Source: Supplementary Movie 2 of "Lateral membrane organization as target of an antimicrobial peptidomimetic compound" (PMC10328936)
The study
The authors ask how AMC-109, a cationic antimicrobial tripeptide mimic, acts on bacterial membranes. They extract lipids from Staphylococcus aureus (strain RN4220), form supported membrane patches on mica in PBS buffer, and image them by atomic force microscopy, alongside simulations and leakage assays.

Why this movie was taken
It follows a membrane patch by high-speed atomic force microscopy right after AMC-109 is added. There are no living cells and no fluorescent markers; colour is height, from 0 nm (black) to 8 nm (white). Mica is black, the membrane dark gold, lateral domains (thicker membrane regions, roughly 30 nm across in untreated membranes) yellow, and an unruptured membrane vesicle white. Single panel, about 400 nm wide; scale bar 100 nm. A text card gives the dose, 2 µg/ml; the dose is later raised to 4 µg/ml. A clock is printed above the image, apparently in min:s; whether it restarts at the second dose is not known. The frame interval is not stated.

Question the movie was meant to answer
Does AMC-109 change the membrane patch or its lateral domains, and if so how and when?

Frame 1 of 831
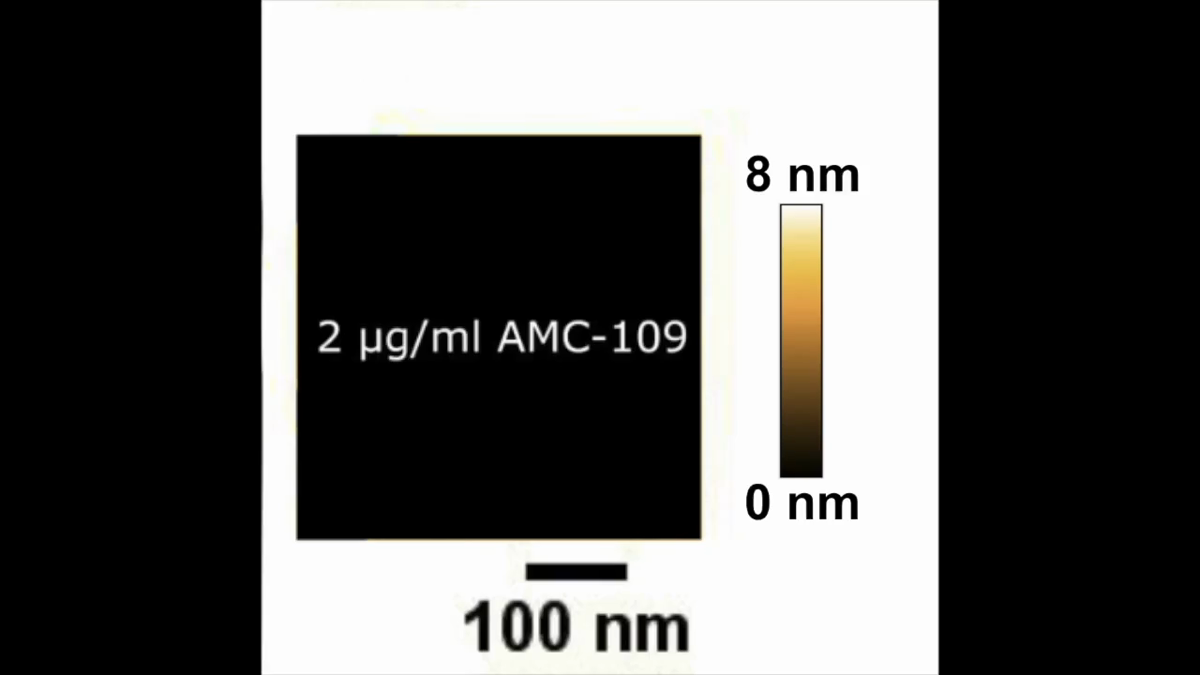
The system is a sheet of lipids extracted from *Staphylococcus aureus* and spread as a bilayer patch on mica, without the cell wall, metabolism or repair that a living bacterium would have. In the bacterium, these lipids are mostly anionic phosphatidylglycerol, with cardiolipin and positively charged lysyl-phosphatidylglycerol (PMC12024345). Many strains add carotenoids such as staphyloxanthin, but RN4220 descends from a line that forms white colonies (PMC7007678), so pigment is probably scarce here. Lipids with different packing preferences can sort sideways into thicker domains, here about 30 nm across before treatment. In living bacteria, comparable domains are thought to help organise membrane proteins.

AMC-109 carries positive charge beside bulky hydrophobic groups, so it should be drawn to the anionic headgroups and then wedge into the outer part of the bilayer. The experiment asks what follows. The drug could open holes, strip lipid from the patch edge, or leave the bilayer whole while dissolving or remixing the domains. Height can separate these outcomes: lost bilayer would expose mica, while lost domains would leave a flatter but continuous membrane. An unruptured vesicle would stand taller than the patch.

The membrane's state cannot yet be read, because this frame is only a card announcing 2 µg/ml AMC-109. Its black background is not bare mica, and the first height image will have to serve as the early-exposure reference, since no untreated membrane has been shown.

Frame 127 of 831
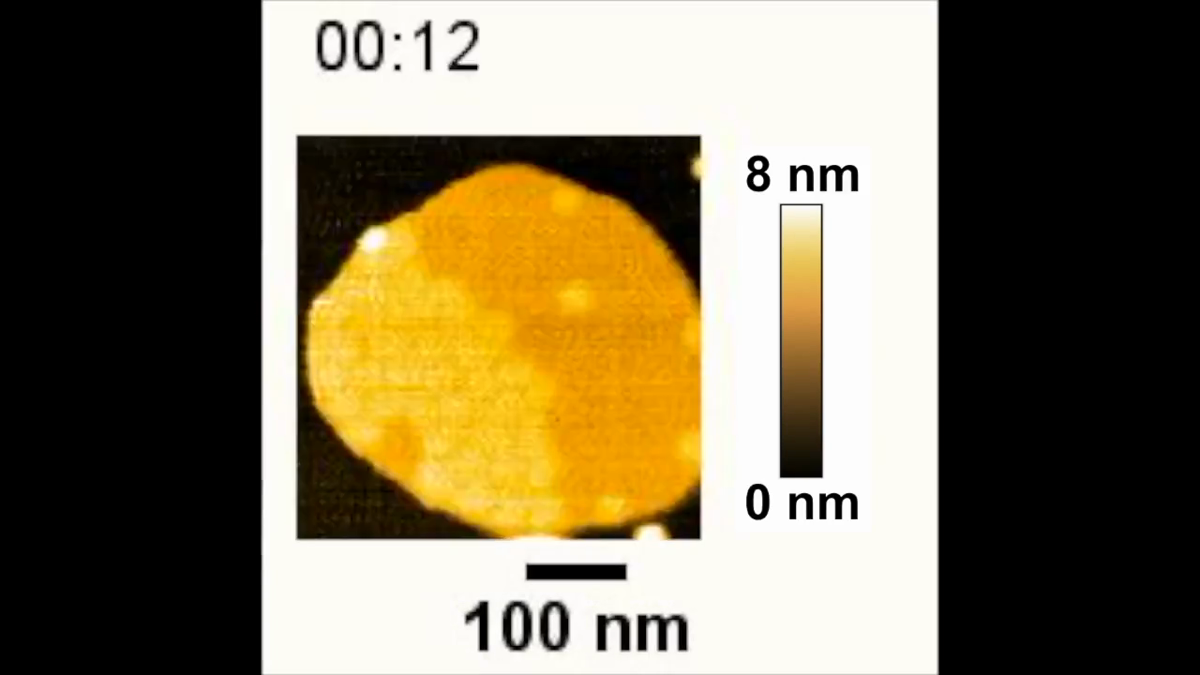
By the printed 00:12, the bilayer is still a continuous sheet with a smooth rim and no mica showing through it, so early AMC-109 exposure has not opened resolvable holes; smaller or fleeting pores could be missed. The lipids are still sorted into two thicknesses. Much of one side is a single thick region, about 200 by 330 nm, enclosing a thinner pocket near the rim, while the thinner membrane opposite holds a few islands, one roughly 30 nm wide.

That region far exceeds the usual untreated domain size, and its uneven boundary would fit smaller domains that have gathered or merged. In untreated patches filmed by the same group, the domains lie scattered and drift without merging, so this gathering is probably an early response to the drug. Binding to anionic lipids could cause it by reducing repulsion between domains. This patch was not shown before treatment, so it may still have started this way. A boundary costs energy where thick and thin lipids meet, so whether this one now retreats, spreads or fades will be informative. The tall particle on the rim is probably an unruptured vesicle.

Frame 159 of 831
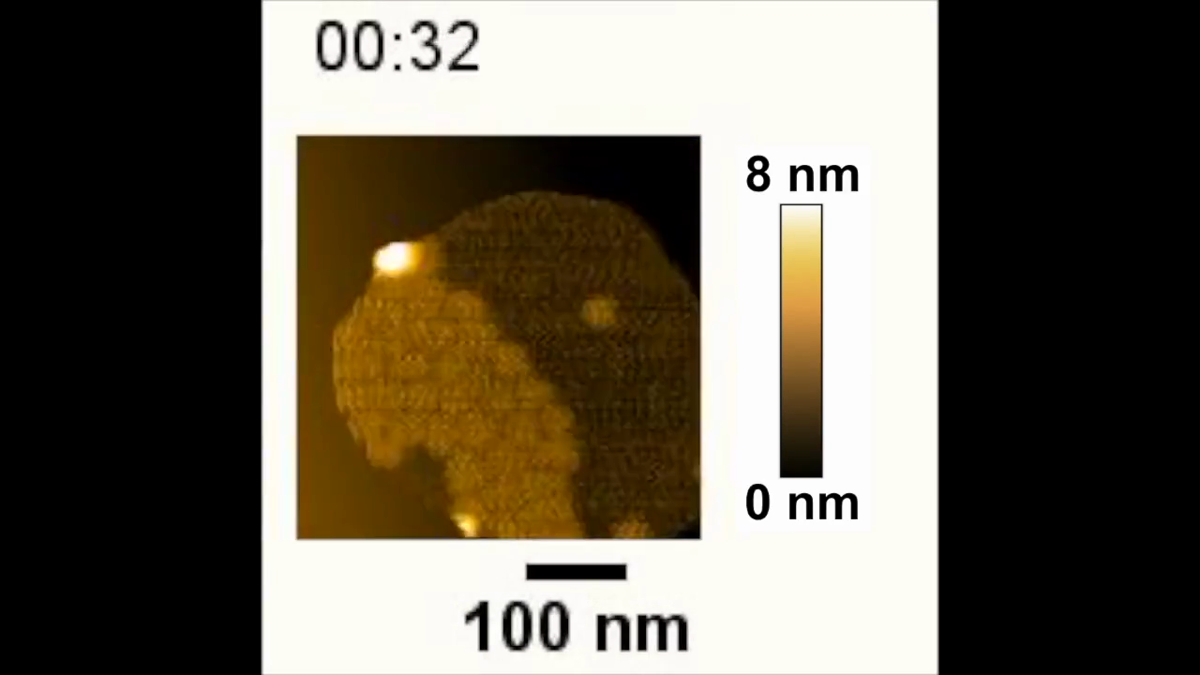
The bilayer keeps both its integrity and its lipid sorting through the first half minute at 2 µg/ml. The large thick region still meets the thinner membrane along a scalloped boundary, and the isolated island of about 30 nm persists. The darkening at 00:32 is a shifted, tilted height baseline, not thinning: mica and membrane change together, and the apparent bite at the rim is probably the old thinner pocket matching the raised mica level.

The thick region shows rounded lobes near the size of untreated domains, so it is more likely a cluster of packed domains than one merged sheet. An island near the rim disappears by 00:18, by dissolving or joining the edge; I cannot tell which. The clearest steady change is at the vesicle on the rim, which widens from about 25 to nearly 50 nm by 00:30, perhaps as more lipid or drug–lipid material joins it. The island does not widen with it, so a blunter probe is an unlikely cause. Another tall particle appears beside the pocket. Drug may already be bound, but too little has accumulated to remix the lipids visibly.

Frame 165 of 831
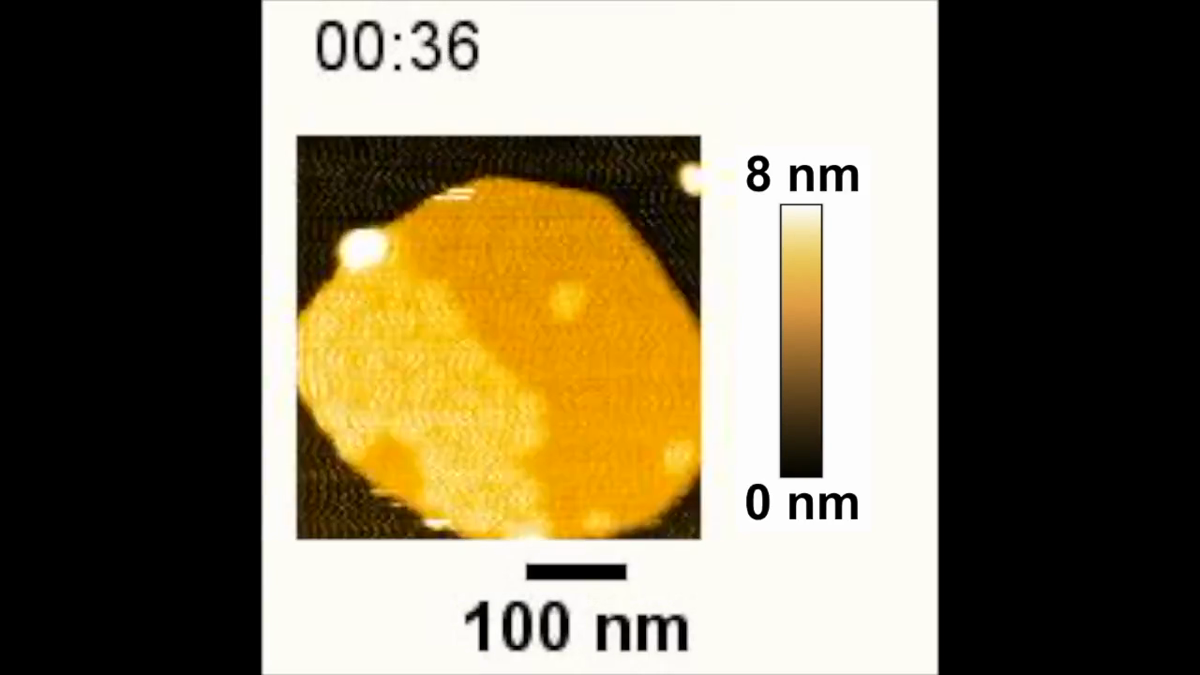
The membrane holds its organisation: by 00:36 the thick region, its boundary with the thinner lipids and the island of about 30 nm all keep nearly the same arrangement. At 00:34 the probe briefly lost a usable height reading, so that frame says nothing about the lipids. With mica near zero again, both membrane levels stand clear of it, confirming that nothing thinned at 00:32 and that the pocket in the thick region is thinner bilayer, not a hole.

So AMC-109 has not yet measurably dissolved or enlarged these domains. The lipids probably still gain more from packing with like neighbours than bound drug takes away. The rim looks straighter in places, perhaps from edge lipids rearranging, though the scan also shifted and may have distorted it. Short streaks at the rim suggest loosely held lipid or drug–lipid material being moved by the probe. The tall particle on bare mica may be a vesicle previously out of view, so I cannot call it a new arrival.

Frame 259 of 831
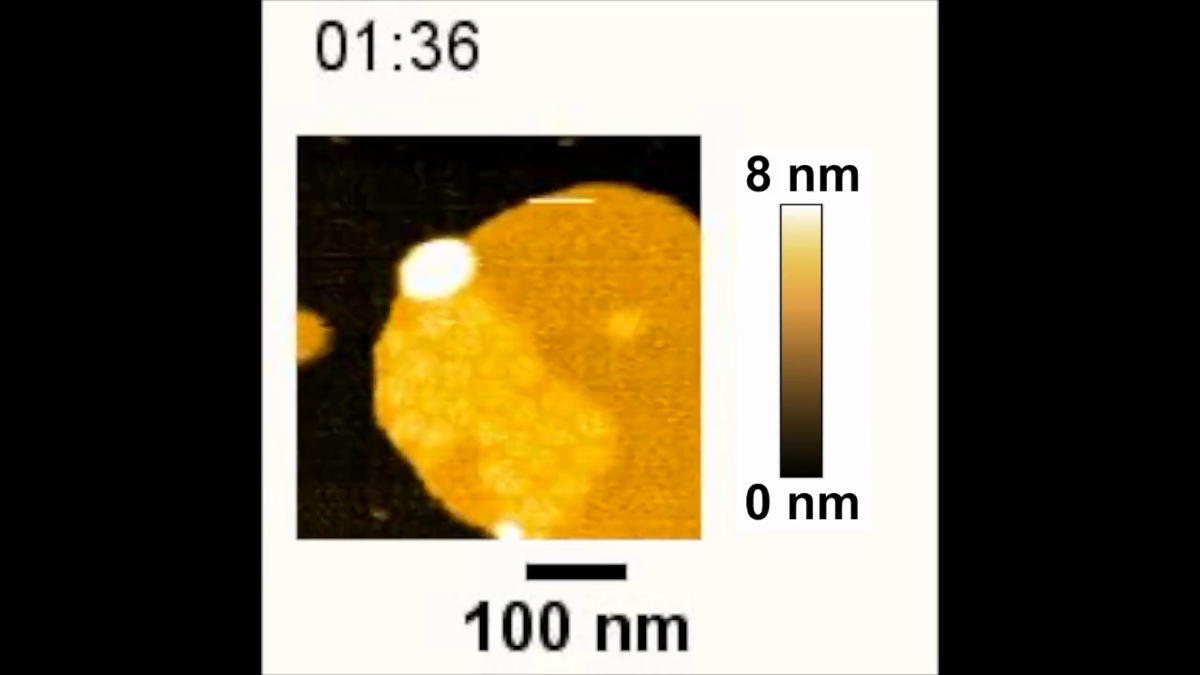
The lipid domains are beginning to give way beside the patch rim, while the bilayer stays intact. At 00:56 the thick region is a mosaic of close-packed rounded domains, roughly the untreated size, which supports the cluster reading over a merged sheet. Its area holds until about 01:10, then falls by roughly a tenth by 01:36. Most of that loss is around the old pocket, where thinner membrane now opens onto the rim. The isolated island and the height step between thick and thin lipids vary between scans but show no lasting loss.

Probably the drug wedges among lipids and makes like-with-like packing less favourable, so lipids start to mix at domain edges first. The loss is still close to the scatter between scans, so it must persist to count.

The rim vesicle keeps enlarging, from about 48 nm at 00:36 to 70 nm by 00:56, then nearly holds its size. It has probably taken up lipid or drug–lipid material from the solution or the patch. The small bilayer patch on mica drifted into view. No holes expose mica, so rupture still lacks support.

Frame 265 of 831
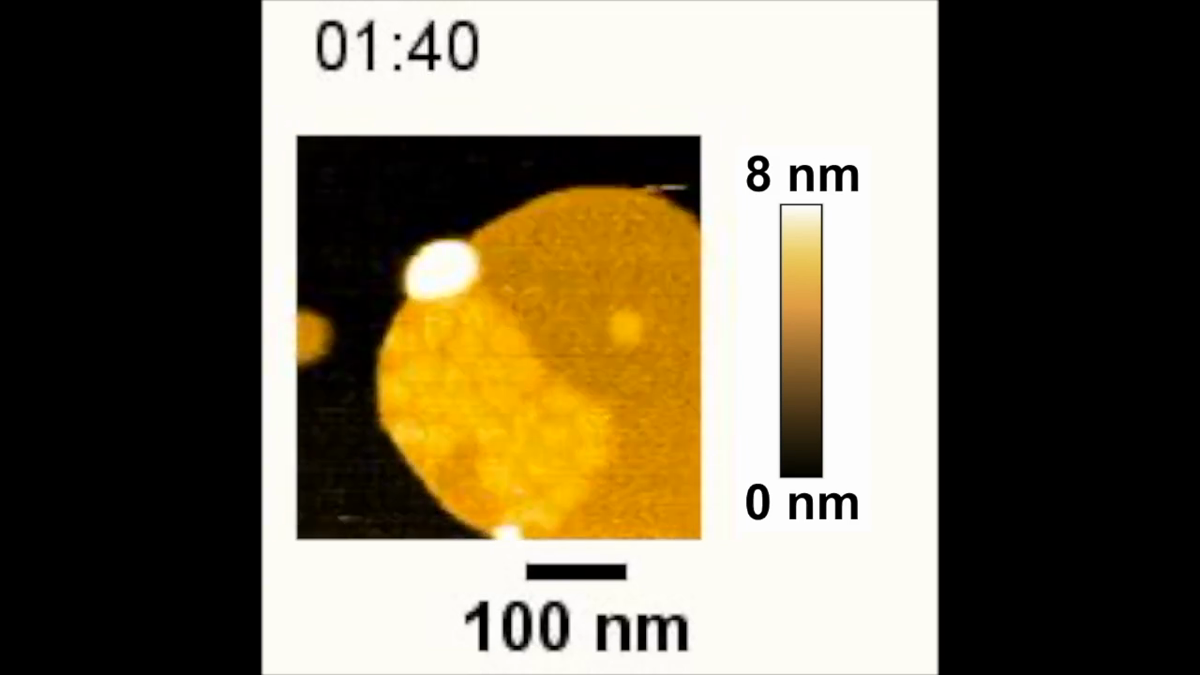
The membrane keeps its lipid domains across these four seconds. The isolated island of about 30 nm and the border between thick and thin bilayer are distinct at 01:40, and both also stand out in the upper, less saturated part of the 01:38 scan. Nothing here therefore suggests sudden drug-driven mixing.

The bilayer did not thicken at 01:38, because mica and membrane jump up together partway through the scan.

The thick region remains a mosaic of rounded domains, but its seams, and the thin strip beside the old pocket, are fainter by 01:40. Domains may be fluctuating or packing closer, though a change this quick is more likely probe resolution. The vesicle holds its size and no hole opens. At 2 µg/ml, bound drug has so far loosened the cluster only at its rim; a loss lasting several scans would show that it is overcoming like-with-like packing.

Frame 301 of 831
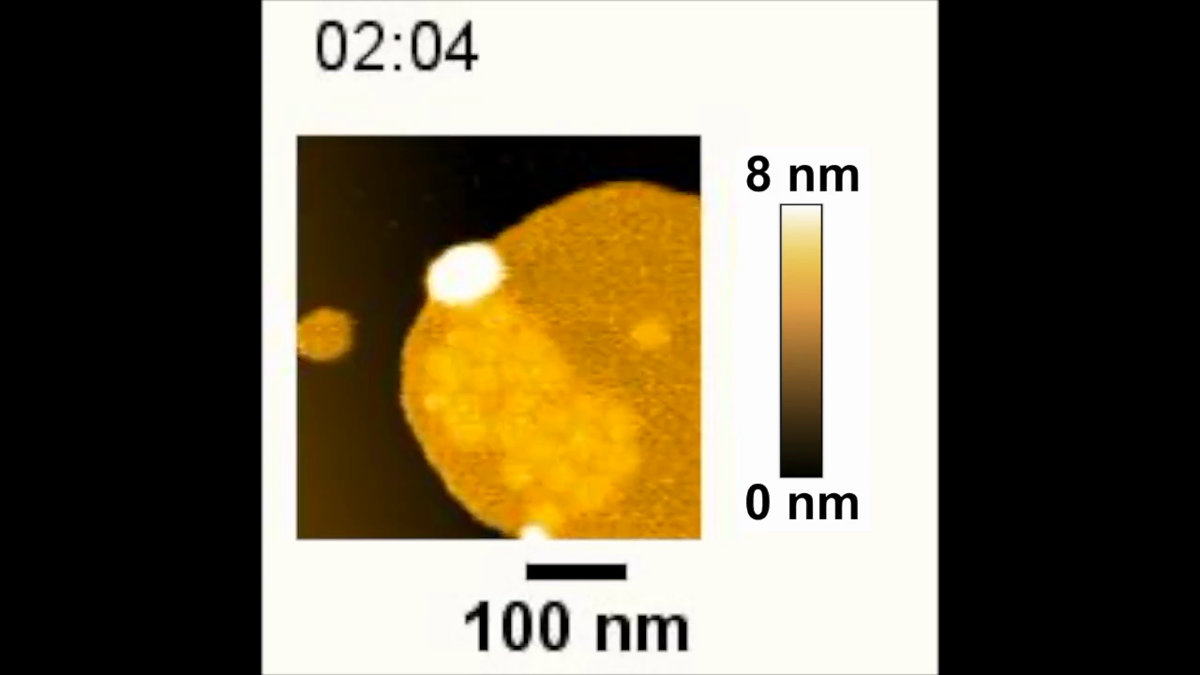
The domain cluster is losing its hold on the patch rim. Until 01:48 thick lipid still reached most of the rim between the vesicle and the old pocket. From about 01:52 thinner bilayer lines that margin and runs into the pocket, and by 02:04 it is roughly 30 nm wide, so the strip first seen at 01:26 now looks like its early step. Since 01:40 the cluster has lost about a fifth of its area.

The cluster shrank there and the patch did not simply grow outward, because the rim keeps a steady gap of about 54 nm to the small bilayer patch on the mica. Nor did the cluster slide inward, since its opposite border has barely advanced toward the isolated island. Drug bound near the exposed edge may weaken like-with-like packing there first, letting domain lipids mix into the thinner phase; domains fusing or rearranging without drug could look similar.

Elsewhere rounded domains and the island remain, though their contrast varies. The overall brightening at 01:52 follows a raised baseline, not thickening. No holes open, so lipid sorting appears to be yielding before bilayer integrity.

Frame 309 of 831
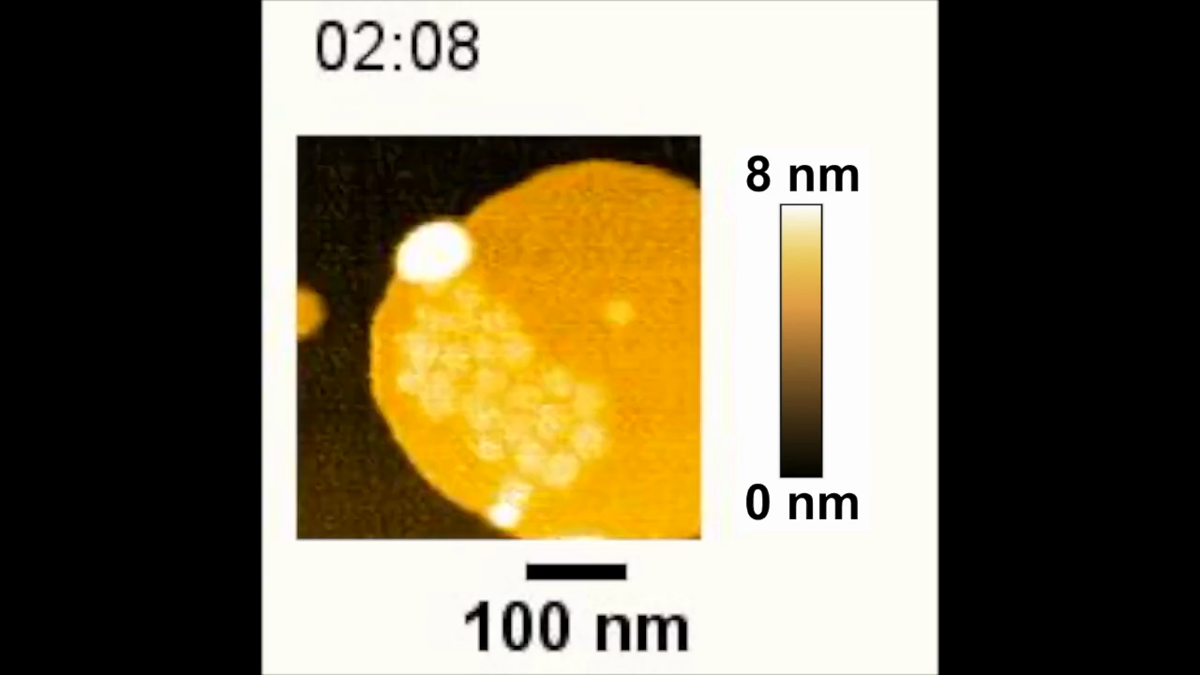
The thick lipids are still sorted into many separate domains, now clearly resolved: by 02:08 the cluster is a raft of close-packed rounded units, each roughly 30 nm across, with thinner lipid in the seams. They touch without fusing, so something probably offsets the boundary energy that favours merging, perhaps repulsion between charged headgroups or bending of the bilayer around each domain.

The sudden clarity is not good evidence of drug-driven separation, because the seams already show in the readable part of 02:06 and the probe lost height above it, so its contact with the membrane may have changed.

The thinner margin along the rim keeps about the same width, which supports a lasting retreat there but shows no further progress. The cluster's opposite border, the isolated island and the vesicle also persist once the field shift is allowed for. A small tall deposit on the rim has merely come into fuller view. With no holes, AMC-109 has not yet broadly remixed or ruptured this bilayer.

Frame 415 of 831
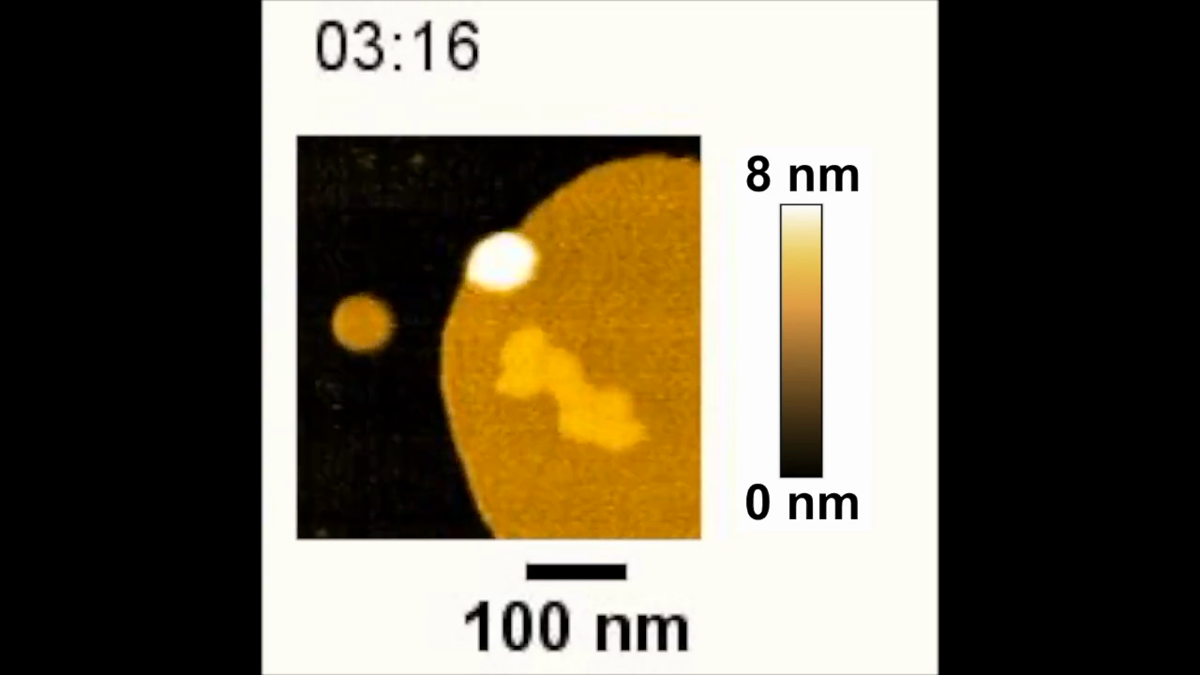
The thick domains are now dissolving into the surrounding bilayer, a sustained loss well beyond scan-to-scan flicker. The isolated island shrinks to a faint spot by 02:20 and is gone by 02:32, while the raft of rounded domains shrinks scan after scan to a lobed strip, roughly a third of its 02:08 area. Because its inward-facing border retreats too, my idea of weakening beginning at the patch edge explains only the first step.

The remaining lipid keeps a clear height step, so domains are lost from their borders inward, not by uniform thinning. Bound AMC-109 probably makes mixing more favourable, letting boundary lipids escape into the thinner phase. Ripening into domains out of view could look similar.

The membrane shows no holes, and the small patch on mica keeps its size, arguing against bulk, detergent-like lipid stripping. The vesicle also persists. Without an untreated comparison here, the drug's role is likely but inferred.

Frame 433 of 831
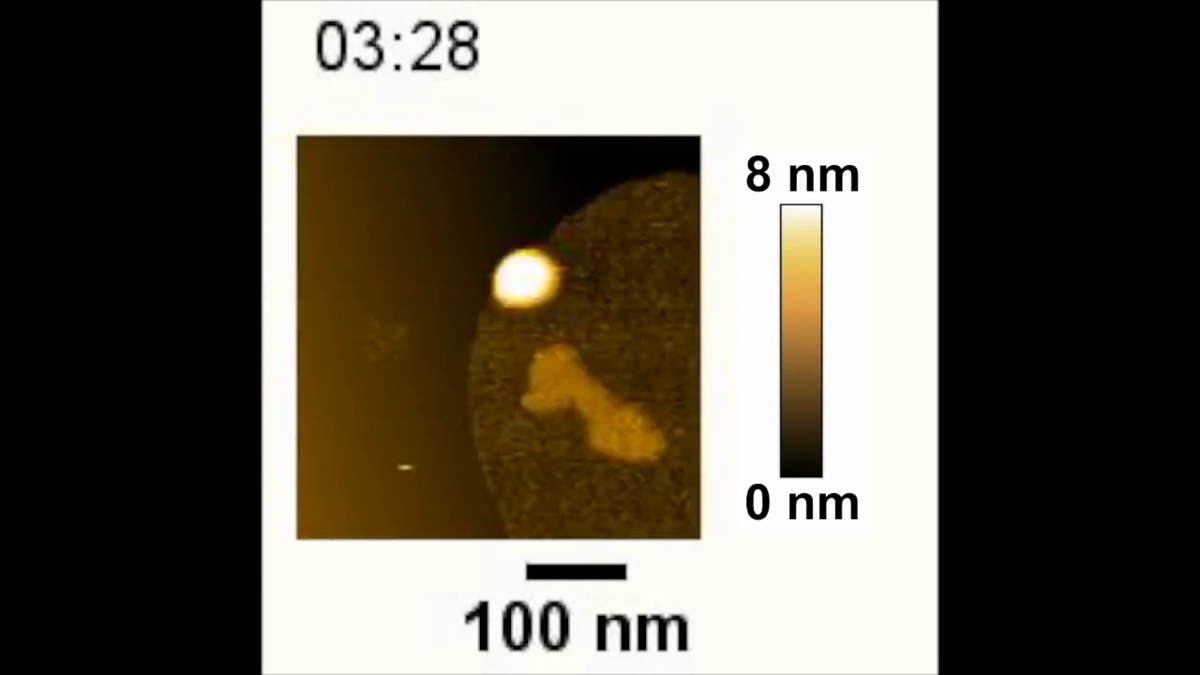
The surviving thick lipids hold together as one connected strip that keeps wasting slowly, losing roughly a tenth to a sixth of its area by 03:22. This continues the loss already under way, with no sudden change in pace. The strip keeps nearly the same length and orientation while its waist narrows, which would fit lipid escaping along its sides. The step up from the thinner bilayer is still sharp, which again argues for loss at the borders over thinning throughout. The smoother outline at 03:28 comes with weak height contrast, so it is poor evidence that the lobes have rounded off.

The bilayer did not thicken at 03:24 or collapse at 03:28. Mica and membrane jump together in the first scan, and a tilted baseline raises the mica in the second. The small patch on mica has therefore probably not been stripped away: faint texture remains in its place, where raised mica could mask its height, but a level scan must confirm this. The vesicle persists, and no hole is evident.

